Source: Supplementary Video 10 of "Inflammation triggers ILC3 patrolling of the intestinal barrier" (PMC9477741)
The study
The authors use intravital two-photon microscopy of the surgically exposed terminal ileum in anaesthetised mice to follow individual ILC3s in living tissue, and test which signals affect their behaviour.

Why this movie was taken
It belongs to the tests of single chemokines. The mouse is Rag2−/− Rorc-GFP Il22-TdT, which lacks T and B cells, so that ILC3s can be followed selectively. Rorc-GFP (green) marks ILC3s; Il22-TdT (red) reports Il22 expression; Hoechst (blue) stains nuclei. The same kind of tissue, ileal villi, is shown before and after intravenous injection of a blocking antibody against the chemokine CCL25 (50 µg), given together with Hoechst, which also serves to check the injection. Title cards separate the parts. Images are 2D projections of a volume typically 40–60 µm thick (7 µm steps), typically one per 60 s. A clock is printed at lower right, apparently min:s. Scale bar 50 µm.

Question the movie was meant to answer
Does blocking CCL25 affect the behaviour of ILC3s in the villi, and if so, how and when?

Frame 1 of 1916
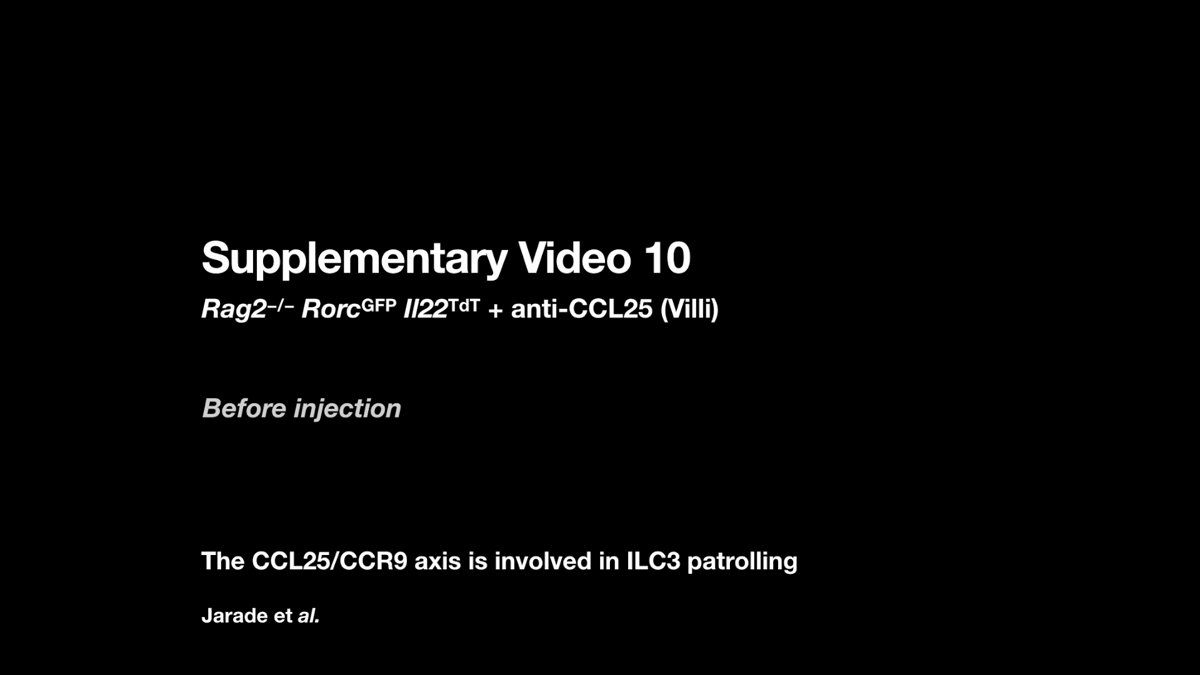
The system is the ileal villus, where ILC3s live in the lamina propria, a connective-tissue core with blood capillaries and a central lacteal, beneath a single layer of epithelium. RORγt, encoded by Rorc, sets ILC3 identity, so Rorc-GFP should mark these cells once Rag2 deletion has removed the T cells that can also express it. In other work, ILC3-derived IL-22 drives epithelial defence and repair; Il22-TdT will report which cells have expressed the gene, but not secretion itself.

Small-intestinal epithelium is known to make CCL25, which acts through the G-protein-coupled receptor CCR9 to guide lymphocytes and promote their motility. Villus ILC3s are reportedly largely immotile in intact mice at steady state, whereas loss of T cells favours patrolling. If CCL25 sustains that patrolling, neutralising it should slow or confine the cells, probably within minutes to tens of minutes, as antibody leaves the vessels and receptor signalling decays.

No tissue is visible yet: the title card announces the "Before injection" part, so the coming cells should show baseline behaviour with CCL25 unblocked. The card also states that CCL25/CCR9 is involved in patrolling; that is the authors' conclusion, still to be weighed against the cell movements.

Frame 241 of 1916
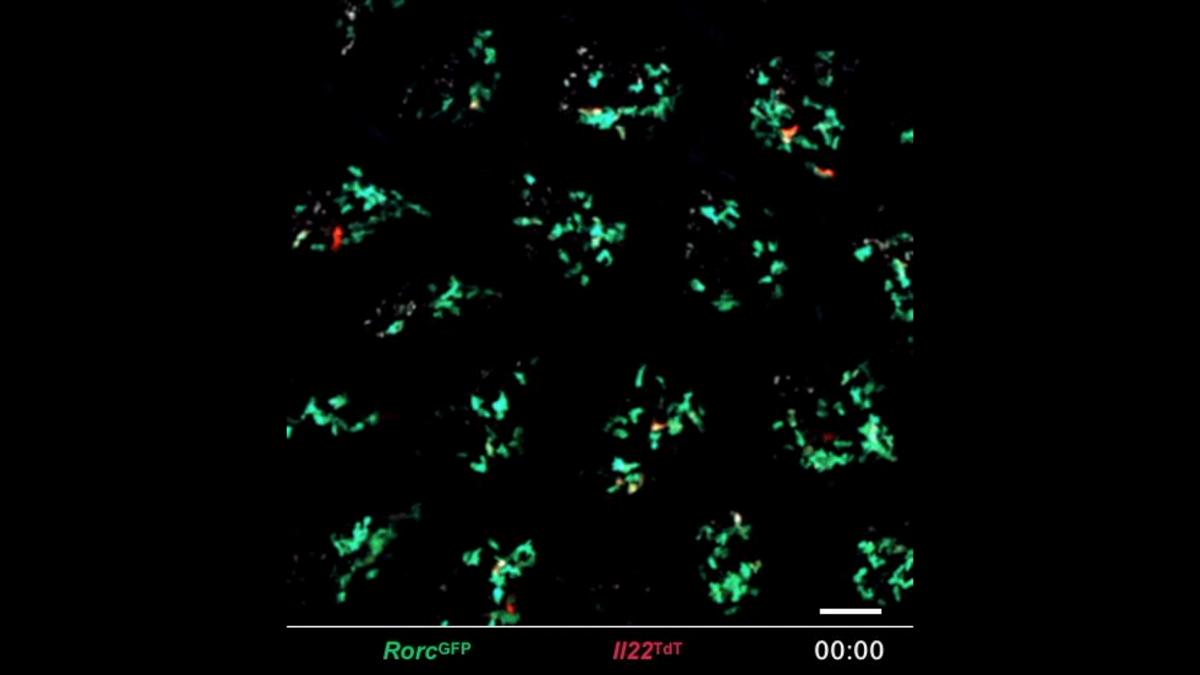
The villus cores hold dense groups of ILC3s at the start of the baseline recording. Each cluster of Rorc-GFP cells, from about 40 to 100 µm long, is probably the lamina propria of one villus cut across or obliquely, while the dark bands between clusters fit unlabelled epithelium and lumen. Such crowding fits a Rag2-deficient gut, where ILC3s are thought to expand, probably because T cells no longer compete for cytokines such as IL-7.

Many ILC3s are elongated or irregular rather than round, which is compatible with amoeboid crawling, but a single time point cannot show movement, and overlapping cells in the projection can mimic long shapes. Only a few cells carry strong Il22-TdT, so high Il22 expression appears restricted to a minority despite shared RORγt identity. The small pale specks are probably autofluorescent material rather than ILC3s. Hoechst nuclei are not evident, as expected before injection.

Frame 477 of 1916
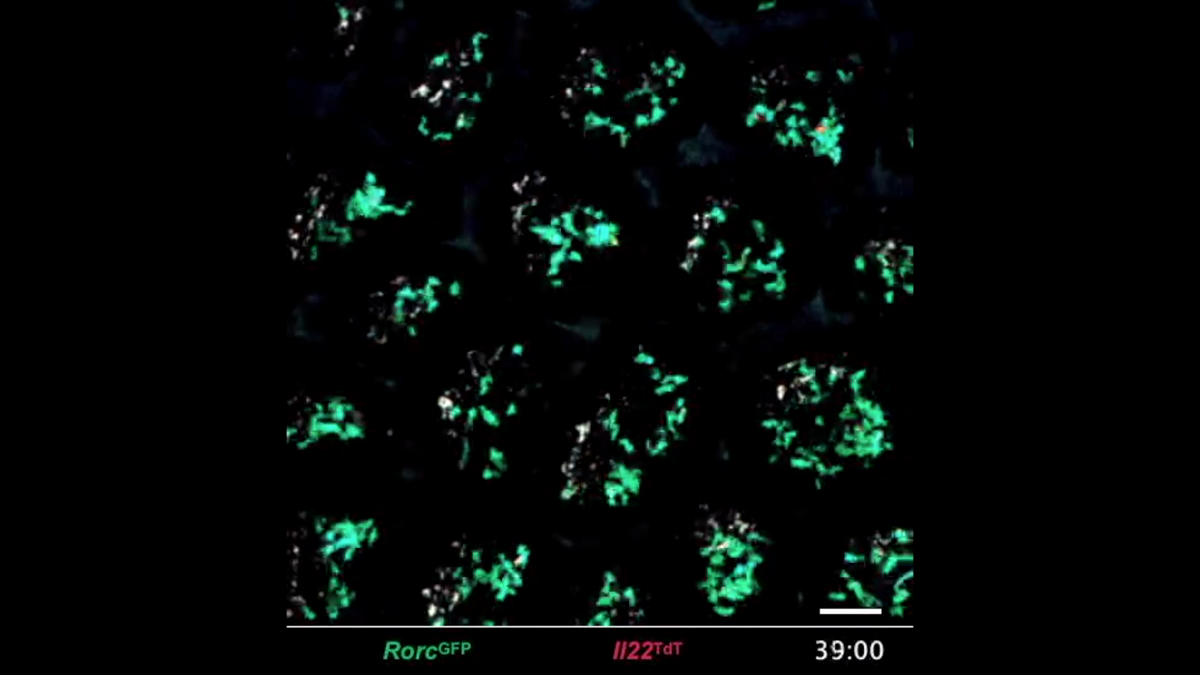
The ILC3s patrol actively at baseline: over 39 min they keep redistributing inside each villus core while the villi stay in place. Cells that stand clear of their neighbours step about 3 µm each minute, and roughly 40% end more than 10 µm away after five minutes. In the large villus, GFP-positive cells repeatedly reshape the groups around its margin, whereas pale specks at one edge hardly shift, so tissue motion cannot explain the change. Those stationary specks strengthen the case for autofluorescent material.

The rare, bright Il22-TdT cells make the motion easiest to read. In one narrow villus a single such cell is visible minute by minute from 5 to 32 min. It enters at one tip, crawls about 100 µm to the opposite end by 20 min, pauses and turns, then comes back about halfway before fading. Its path averages about 7 µm/min, and its fastest stretch about 14 µm/min. The turn at the villus end fits confinement by epithelium and basement membrane. The fewer bright Il22-TdT cells at the end probably reflect cells leaving the imaged depth, since stable reporter protein should not vanish this fast. More specks, more GFP and faint signal between villi appear over time before any Hoechst, so slow focal drift is likely. CCL25 dependence remains untested.

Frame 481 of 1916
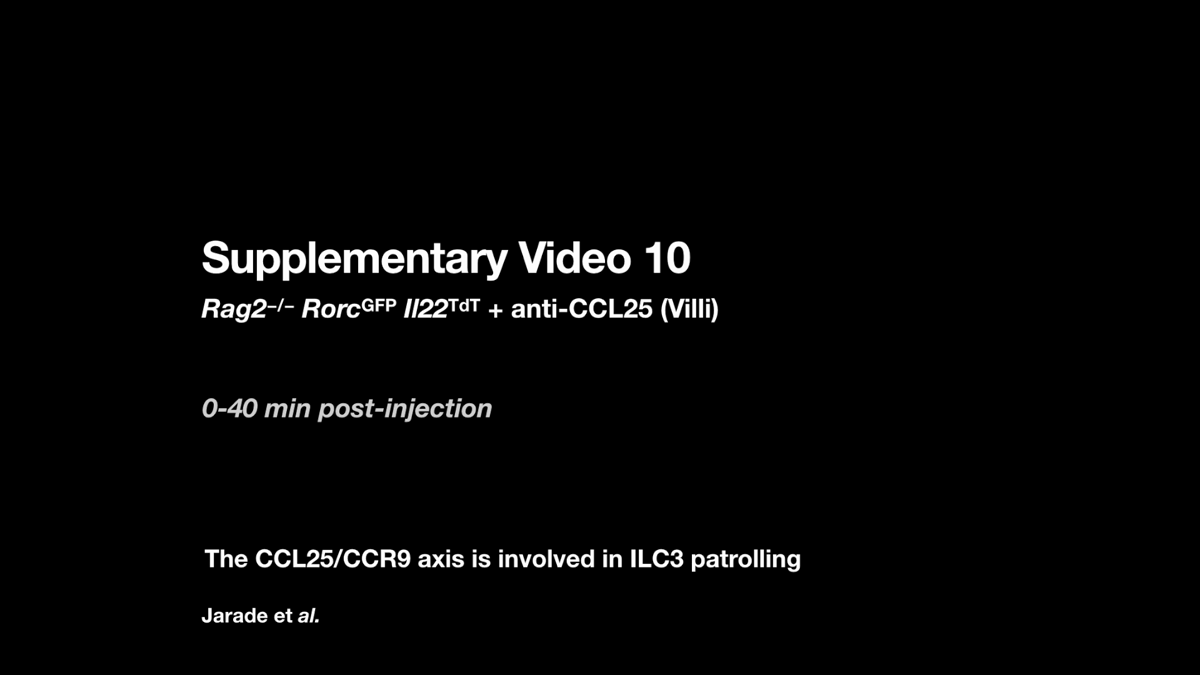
The ILC3s now enter the test phase: the card announces 0–40 min after anti-CCL25 injection, but no cells are visible, so this interval shows no response yet.

The antibody can only act once it leaves the blood and binds CCL25 in the tissue. Villus capillaries are known to be fenestrated, which should help, but an IgG diffuses far more slowly than Hoechst, and chemokine already held on matrix or engaged with CCR9 may keep signalling for a while. Nuclear Hoechst would therefore confirm that the injection reached the villi, without proving that CCL25 is neutralised there. Early patrolling would be compatible with a delay and would not rule out a CCL25 requirement.

If CCL25 sustains motility, ILC3s should slow or stay in place while the villi remain populated; loss of cells would instead suggest exit, death or focal drift. Prolonged anaesthesia or imaging could also slow them, and this movie announces no control-antibody sequence so far.

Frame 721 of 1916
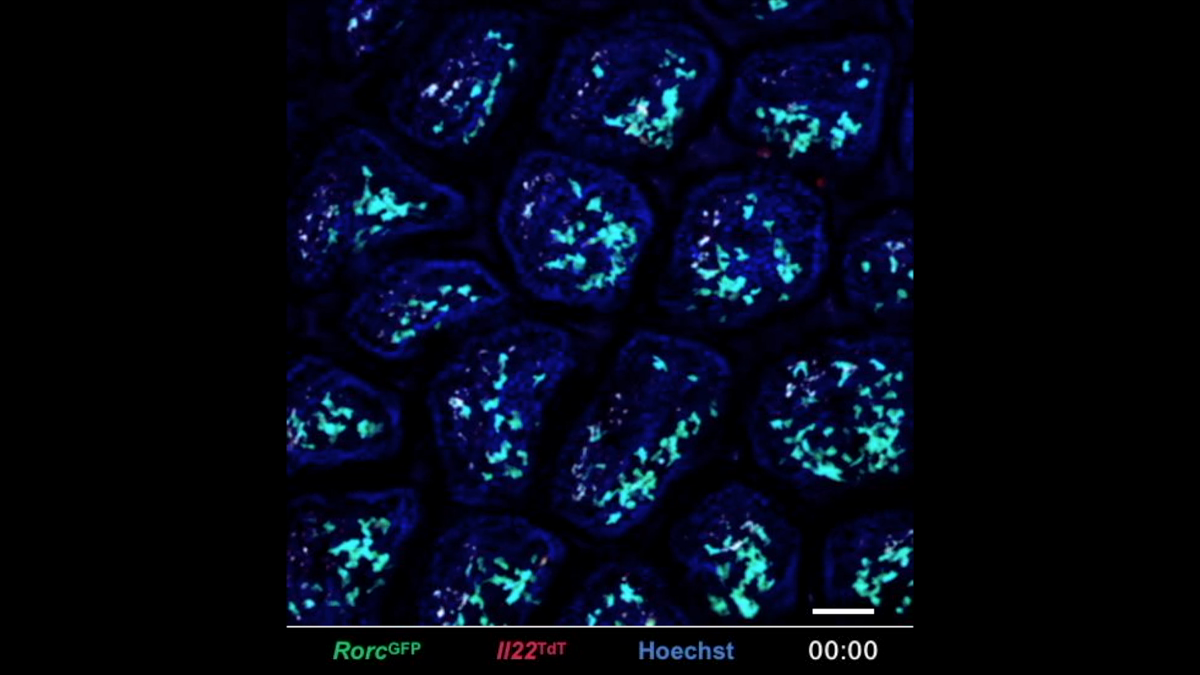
The injected Hoechst has evidently reached the villi by the start of this sequence (clock 00:00), which supports successful delivery but not yet CCL25 neutralisation. Nuclear-sized dots and a faint rim now outline each villus. The ILC3s lie mostly inside that rim, supporting the earlier reading that they occupy the lamina propria, with epithelium and lumen forming the gaps between clusters.

Rorc-GFP cells still fill the cores, many of them irregular or elongated, so there is no sign of wholesale ILC3 loss or rounding. Their shape cannot show whether they are crawling. GFP cells also give signal in the Hoechst channel over much of their bodies, probably spectral overlap as well as nuclear dye.

In many villi the pale specks gather on one side and ILC3s on the other; tilted villi sampled at different depths could explain this. Strong Il22-TdT remains rare, and the isolated spots between villi are probably luminal material. This is the starting distribution against which any slowing must be judged.

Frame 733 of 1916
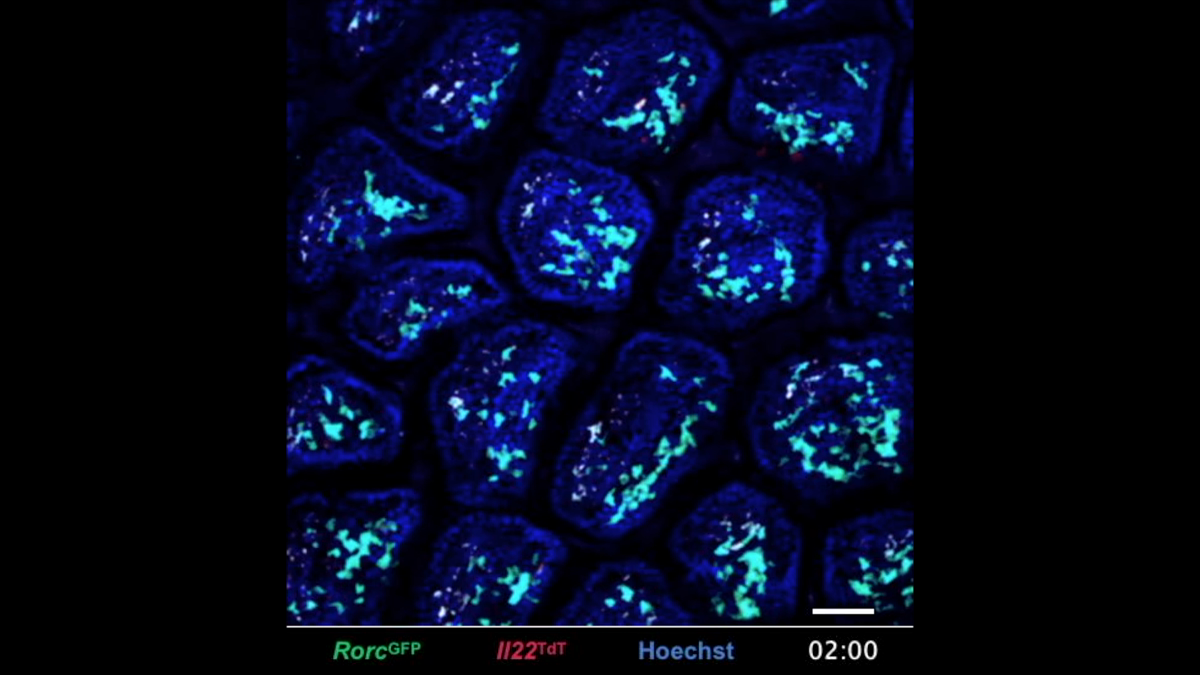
The ILC3s are still crawling and changing shape two minutes into this sequence, so the injection has not stopped their patrolling at once. In the elongated central villus, cells along one flank go from separate clumps to a thinner, drawn-out chain, and in a neighbouring villus two compact cells give way to a branched, stretched form. The pale specks and villus borders hardly move, which argues against tissue motion, though crowding makes individual cells hard to follow at one image per minute.

Hoechst keeps accumulating: nuclei brighten within the cores and in the epithelial rim, most strongly in the two central villi. The dye is probably still leaving the subepithelial capillaries and binding DNA, with local perfusion or depth setting the differences between villi. Anti-CCL25, a much larger molecule, probably lags behind, so continued motility fits incomplete neutralisation or residual CCR9 signalling and does not yet test CCL25 dependence.

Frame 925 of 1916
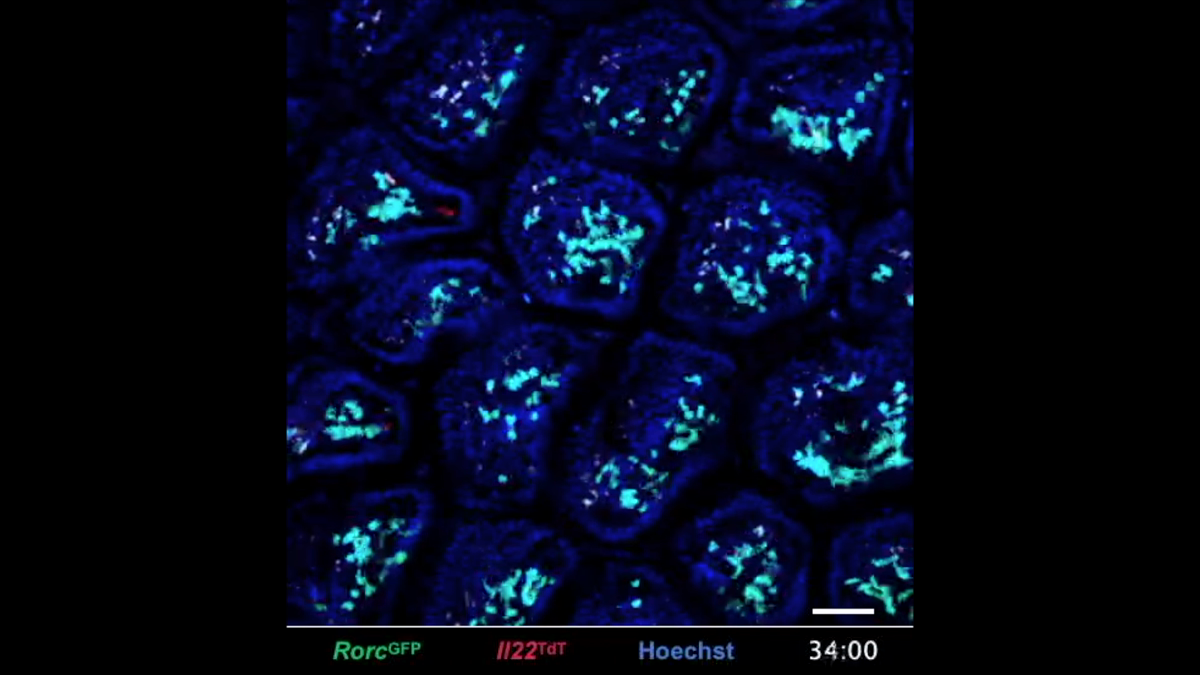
The ILC3s patrol at near-baseline pace for about 20 min after injection, then begin to slow, so the effect of anti-CCL25 probably starts within this interval. In the first 20 min, separable Rorc-GFP cells still step about 2.5 µm each minute: the chain in the elongated central villus splits into two groups by 7 min and regroups, and the ring in the large villus rearranges. A faint Il22-TdT cell in the tapered villus appears to crawl through the ILC3 cluster between 13 and 22 min, covering roughly 60 µm. From about 20 min, cells increasingly reoccupy the same ground from one image to the next; by 34 min the crescent along one side of the large villus and the cluster in the tapered villus largely stay in place, although arms and small groups still reshape. No villus arrests abruptly. Such a gradual, delayed decline fits antibody seeping from the capillaries and CCR9 signalling fading, but crowding can hide movement and slow time-dependent decline is also possible.

Hoechst dims in several cores and pale specks fade in the elongated villus, suggesting slow focal drift, perhaps with bleaching, so missing cells need not have left. The dark centre of the large villus may be its lacteal. A strong Il22-TdT signal at the tapered villus's narrow end at 33–34 min probably marks a cell entering view rather than new induction.

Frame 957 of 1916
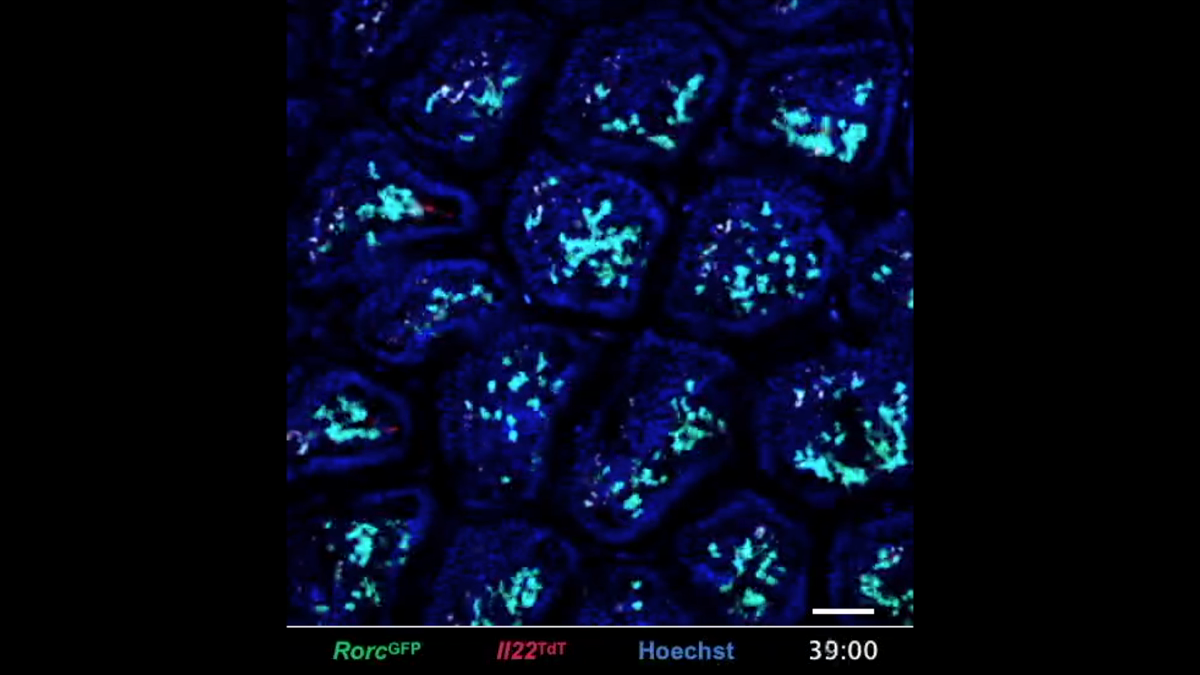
The ILC3s have slowed clearly by 39 min, essentially the end of this first post-injection period, although some still crawl. Separable Rorc-GFP cells now step little more than 1 µm each minute, about half the pace of the period's start, and most groups overlap their own positions from one image to the next. This extends the decline that began at about 20 min and fits CCR9 signalling fading as antibody reaches the villi.

The remaining motion is local. An Il22-TdT-positive cell in the tapered villus stays near the tip and looks compact at 36 min, then stretches out and advances about 15 µm to the edge of the ILC3 cluster, trailing a thin tail. That pause-and-go sequence fits amoeboid migration and supports the view that this signal came from a mobile cell rather than new Il22 induction. In the villus beside the compact central cluster, GFP-positive clumps loosen into separate cells, while the chain in the elongated villus joins and breaks again. The crescent in the large villus persists as its edges change, as if members shift within a group that holds its place. Residual CCL25 or other cues could sustain this motility.

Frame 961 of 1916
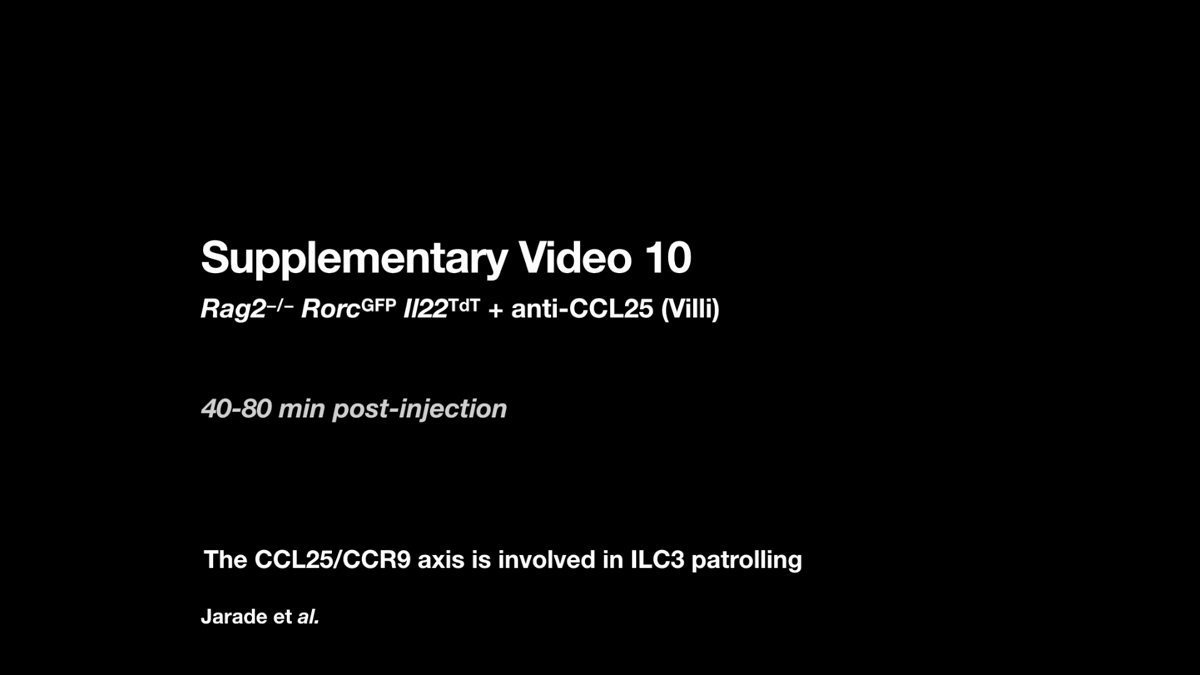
The ILC3s are out of view again: the card opens the 40–80 min period after anti-CCL25, so there is no new cell behaviour to report. The last tissue image showed Rorc-GFP cells still filling the villus cores, many with irregular, extended shapes, so the slowing under way by 39 min was not due to loss of cells.

In other migrating leukocytes, actin-driven polarity usually fades within minutes once Gi-coupled chemokine signalling stops. The lag of some 20 min before slowing would therefore probably lie mainly upstream, in antibody penetration and in clearing stored CCL25 while the epithelium may keep secreting more. Loss of CCL25's motility-promoting effect should leave cells stretching less and wriggling in place; loss of guidance alone should leave them crawling, but with altered paths. Recovery of patrolling would point to incomplete blockade or other cues. The longer exposure also makes anaesthesia, phototoxicity and falling perfusion stronger alternative explanations for further slowing.

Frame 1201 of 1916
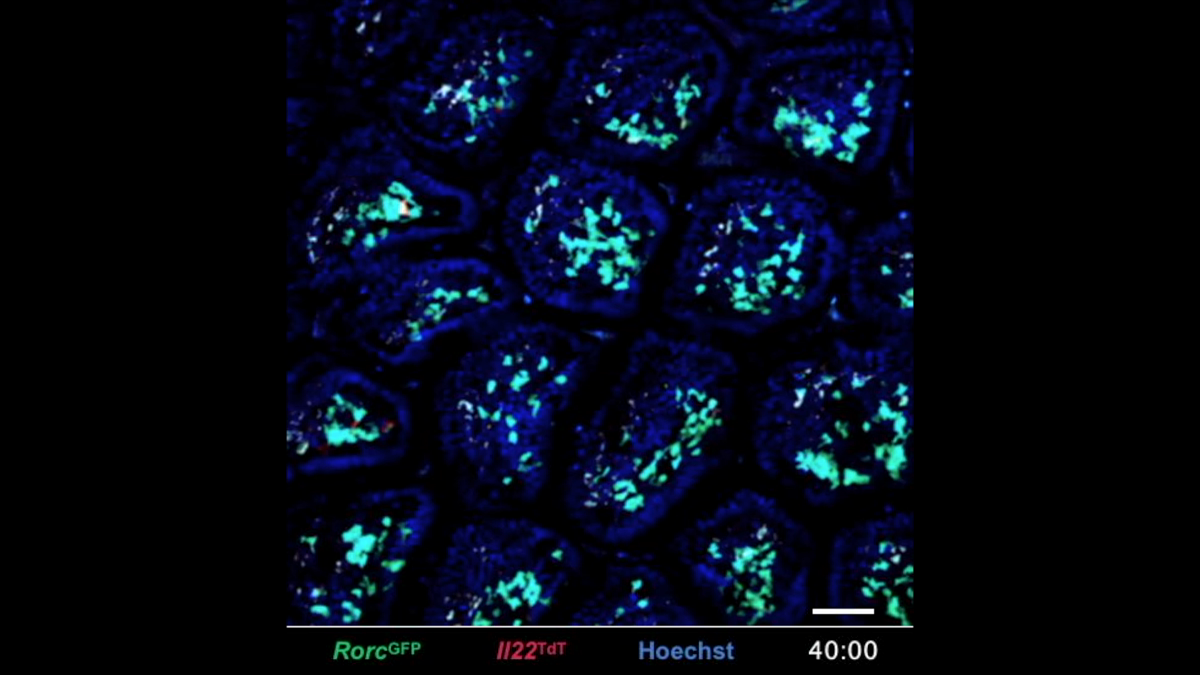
The ILC3s enter the 40–80 min period still filling the villus cores, with no sign that blockade has caused wholesale loss or rounding. Many Rorc-GFP cells remain stretched or irregular, although some in the villus beside the elongated one look compact and well separated. One time point cannot distinguish crawling cells from cells that have stopped in an extended shape.

The chain in the elongated villus and the crescent in the large one persist, so the coming movement can be compared in the same villi. The Il22-TdT-positive cell in the tapered villus lies at the cluster's edge, and a narrow villus below holds a few weaker Il22-TdT signals, so Il22 expression still appears restricted to a minority.

Hoechst clearly outlines the epithelium, and most ILC3s sit within it. In the two narrow villi, a dark zone separates the cluster from the epithelial nuclei near the tip; this could be cell-poor stroma, local fluid or a depth effect.

